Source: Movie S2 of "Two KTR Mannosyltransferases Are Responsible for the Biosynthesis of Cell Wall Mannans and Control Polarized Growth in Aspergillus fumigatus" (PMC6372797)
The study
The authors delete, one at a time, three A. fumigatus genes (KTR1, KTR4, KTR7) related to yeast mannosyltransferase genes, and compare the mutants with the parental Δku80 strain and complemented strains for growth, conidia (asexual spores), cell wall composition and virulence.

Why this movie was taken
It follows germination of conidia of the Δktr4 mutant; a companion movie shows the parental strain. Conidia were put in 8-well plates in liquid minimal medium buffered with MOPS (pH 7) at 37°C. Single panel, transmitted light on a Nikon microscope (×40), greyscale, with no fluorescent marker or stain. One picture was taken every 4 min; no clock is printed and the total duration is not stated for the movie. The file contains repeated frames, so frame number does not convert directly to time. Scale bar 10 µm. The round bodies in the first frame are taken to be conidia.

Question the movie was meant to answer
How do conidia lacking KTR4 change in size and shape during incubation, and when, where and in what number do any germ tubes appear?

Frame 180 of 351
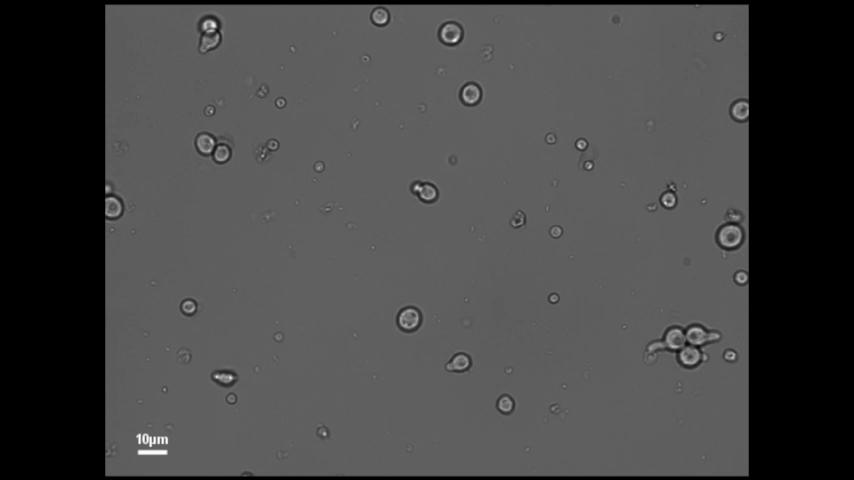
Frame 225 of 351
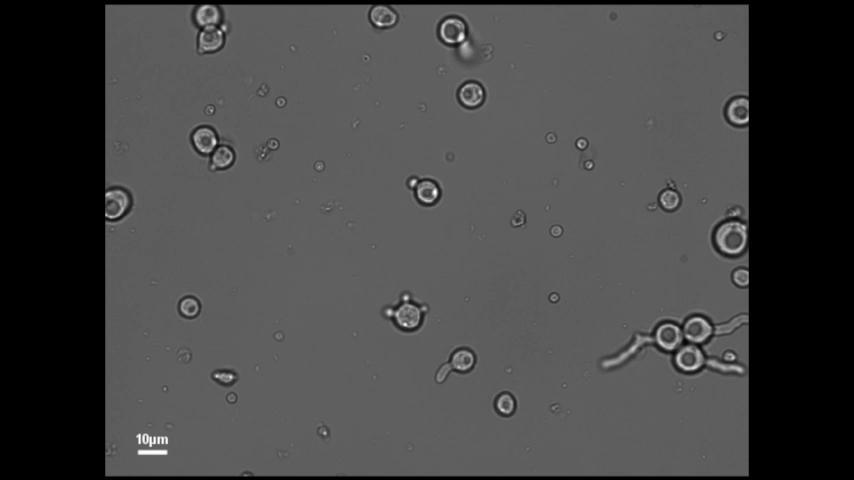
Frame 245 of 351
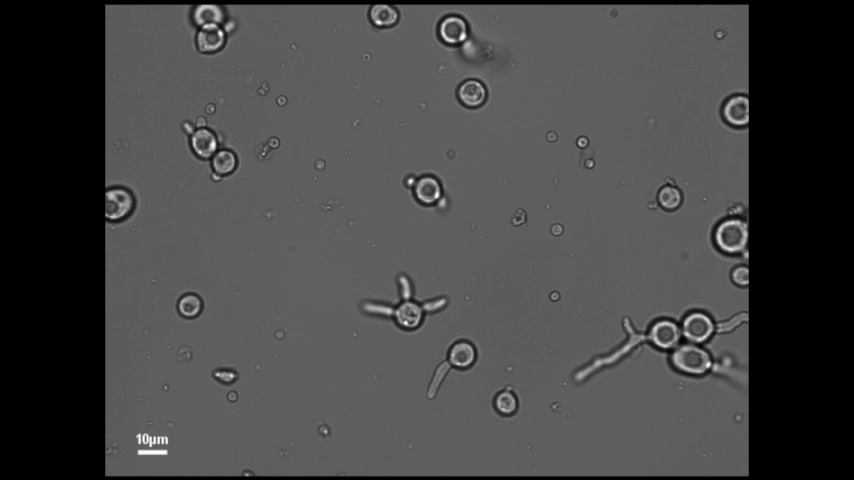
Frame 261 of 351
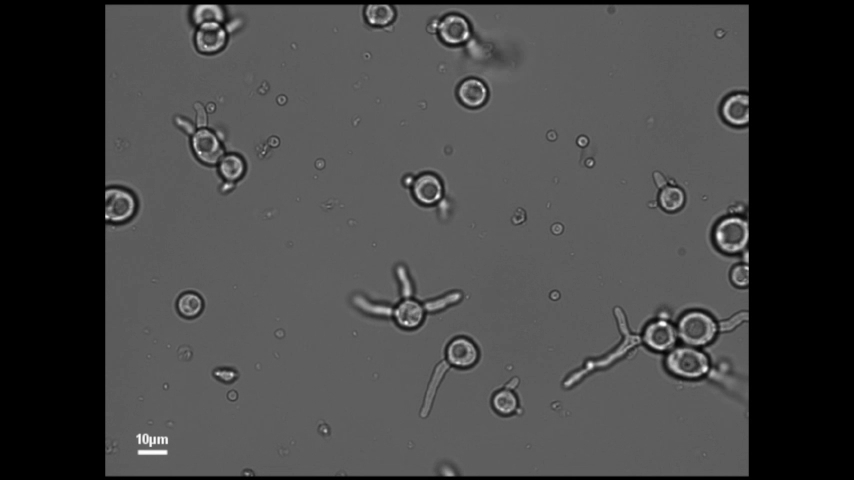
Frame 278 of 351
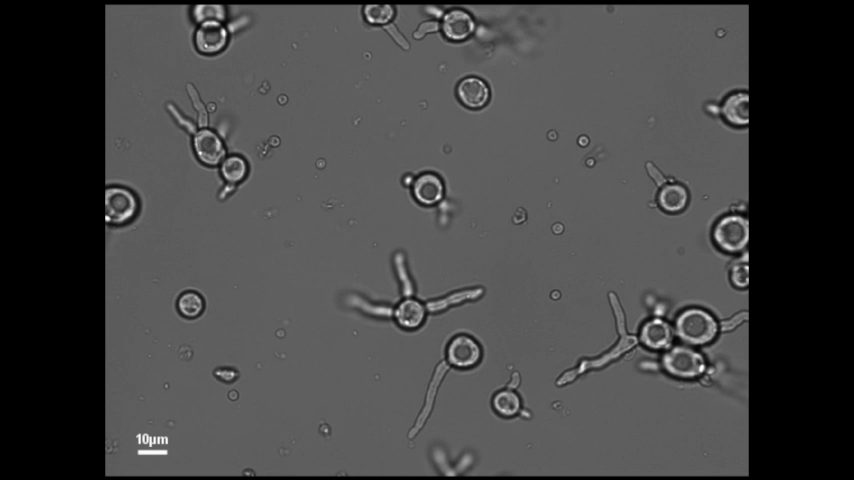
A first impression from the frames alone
The conidium body keeps swelling for hours after its germ tube is established. In the frames, the right trio member widens from about 9 to 16 µm while carrying a growing tube, and its neighbours are pushed apart. Germination normally redirects most wall growth from the whole surface to the tip (established knowledge). Here both modes run together, so the old conidial wall probably remains extensible without KTR4, or the lateral wall is still receiving synthesis. The notes record this widening; its importance is that it separates polarity onset from the end of isotropic growth.

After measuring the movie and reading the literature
Mutant mould spores keep ballooning after sprouting
In one movie of the mould Aspergillus fumigatus lacking the sugar-transferring enzyme KTR4, 7 of 8 measured spores went on swelling for hours at close to their earlier rate after they sprouted, whereas 5 of 5 normal spores in the companion movie slowed sharply.

No test of cause could be run: there is no wall label, osmotic support, z-stack or complemented-strain movie. What follows is about behaviour in one field per strain.

When an Aspergillus conidium germinates it first swells evenly, then puts its growth into a germ tube. In Δktr4 the second step usually starts without ending the first.

The right trio member shows a tube from about frame 150, when its body is 5.2 µm wide. It is 6.1 µm at frame 180, 12.7 at 291 and 13.8 at the end. The first reader's 9 to 16 µm lies nearer the dark halo (7.7 to 14.5), but the doubling is real. Focus does not explain it: centres of the touching cells move from about 7 to 13-14 µm apart, and two of three inert particles stay flat.

After emergence (48-180 min), 7 of 8 measured mutant cells kept widening at 0.88-1.47 of their own earlier rate; 5 of 5 parental cells fell to 0.05-0.26. Absolute rates do not overlap (0.45-1.25 against 0.04-0.25 µm/h). The exception, which makes three tubes at once, halves its rate, and its minor axis grows no more than a parental one. One of the seven is fitted poorly. Parental cells brake over about an hour, not instantly, and mutant cells also slow in the last 96 min. So the mutant's brake is missing or late, not abolished for ever. In one lone cell the body gained about as much surface as its tube, roughly 270 and 300 µm².

The statement that polarity onset and the end of isotropic growth separate is supported. The proposed mechanism, an extensible old wall or continuing lateral synthesis, is untested. It is plausible because this mutant lacks wall galactomannan; diffuse secretion and vacuole enlargement remain open.

The paper reports the endpoint: germinated conidia at 16 h are about 13 µm in the mutant and 7.5 µm in the parent, and normal after complementation (Fig. 5B). It uses the movies for tube number and position. I found no statement or plot of swelling after emergence. The nearest paper opened describes the behaviour in words for another A. fumigatus mutant, ΔarvA, whose conidia "continue swelling despite hyphal growth occurring". Galactomannan-related mutants show larger swollen conidia or ballooned hyphae.

Verdict: a robust effect in 7 of 8 cells, half contained in the paper's endpoint, and a new case of a recently described behaviour. The addition is single-cell timing. Decisive next: labelled wall, osmotic support, and movies of complemented, Δktr7 and dfg strains.

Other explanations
1) Focus or halo growth. AGAINST: centre distances nearly double; two edge definitions agree; two of three inert particles are flat. FOR: no z-stack, one particle wanders. Likelihood 0.03. 
2) Equal parental behaviour, or tube bases widening the fit. AGAINST: minor axis 1.13-1.20 fold in the parent against 1.46-1.75 in 7 of 8 mutant cells. FOR: one mutant cell, 1.18, matches the parent. Likelihood 0.03. 
3) A polarity-machinery defect (diffuse secretion) rather than a soft wall. FOR: multiple simultaneous tubes and the paper's own reading as loss of polarity. AGAINST: tubes stay narrow while the body swells; the cell with most simultaneous tubes swells least. Overlaps with the insertion version. Likelihood 0.3. 
4) Vacuole expansion driving volume. FOR: a large round clear centre grows in swelling bodies. AGAINST as a full account: the wall must still extend, and the clear centre may be partly a lens effect. Contributor, 0.3. 
5) Larger starting conidia. AGAINST: three mutant cells emerge at 4.7-5.2 µm, within about the parental range (4.4-5.4), and still double. FOR: four of the others emerge at 6.2-7.9 µm. Likelihood 0.05. 
6) Field or culture difference between two single movies. Cannot be excluded; 0.05.

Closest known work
NEAREST: PMC13317216 (passages opened), A. fumigatus ΔarvA, 2026: hyper-swollen conidia "continue swelling despite hyphal growth occurring", with multiple tubes, and wild-type conidia stop swelling once the first tube emerges. Same behaviour and species; different gene (putative lipid transporter), images at 24 and 48 h in the passages read. Left as new here: the same behaviour in Δktr4, with single-cell timing against the parent. 
PMC6669337 (opened): dfg sextuple mutant, swollen conidia 1.5 times larger at 4 h, faster germination; no post-germination size found. 
PMC6240093 (opened): the same genes as cmsA/cmsB; balloon-like hyphae attributed to a weaker wall under osmotic pressure; no conidium time course found. 
PMC8262895 (opened): Congo red Quasimodo cells keep swelling but form no tubes. 
PMC7825634 (opened): parental strain tracked every 4 min, volume only before tubes.

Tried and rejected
Focus or halo artefact: rejected with centre distances, a second edge definition and inert particles. Onset timing error: ±10-frame shifts change nothing. Tube-base widening: rejected by minor axes, except that the three-tube mutant cell then falls in the parental range. An earlier claim of mine that all 8 of 8 mutant cells escape the brake is narrowed to 7 of 8. Excluded: p495/p500 after frame 290 (crossing hyphae); UL (fit jump); late p288 fits are noisy. The reader's 9 to 16 µm is not reproduced at the inner rim (6.1 to 12.7). One cell with no visible tube swells along a similar course (4.5 to about 11 µm); a small late cell (s189) levels off at 7.8 µm from about frame 270, so not every mutant body becomes giant. Searches gave only ΔarvA as a clear earlier statement of simultaneous swelling and hyphal growth.

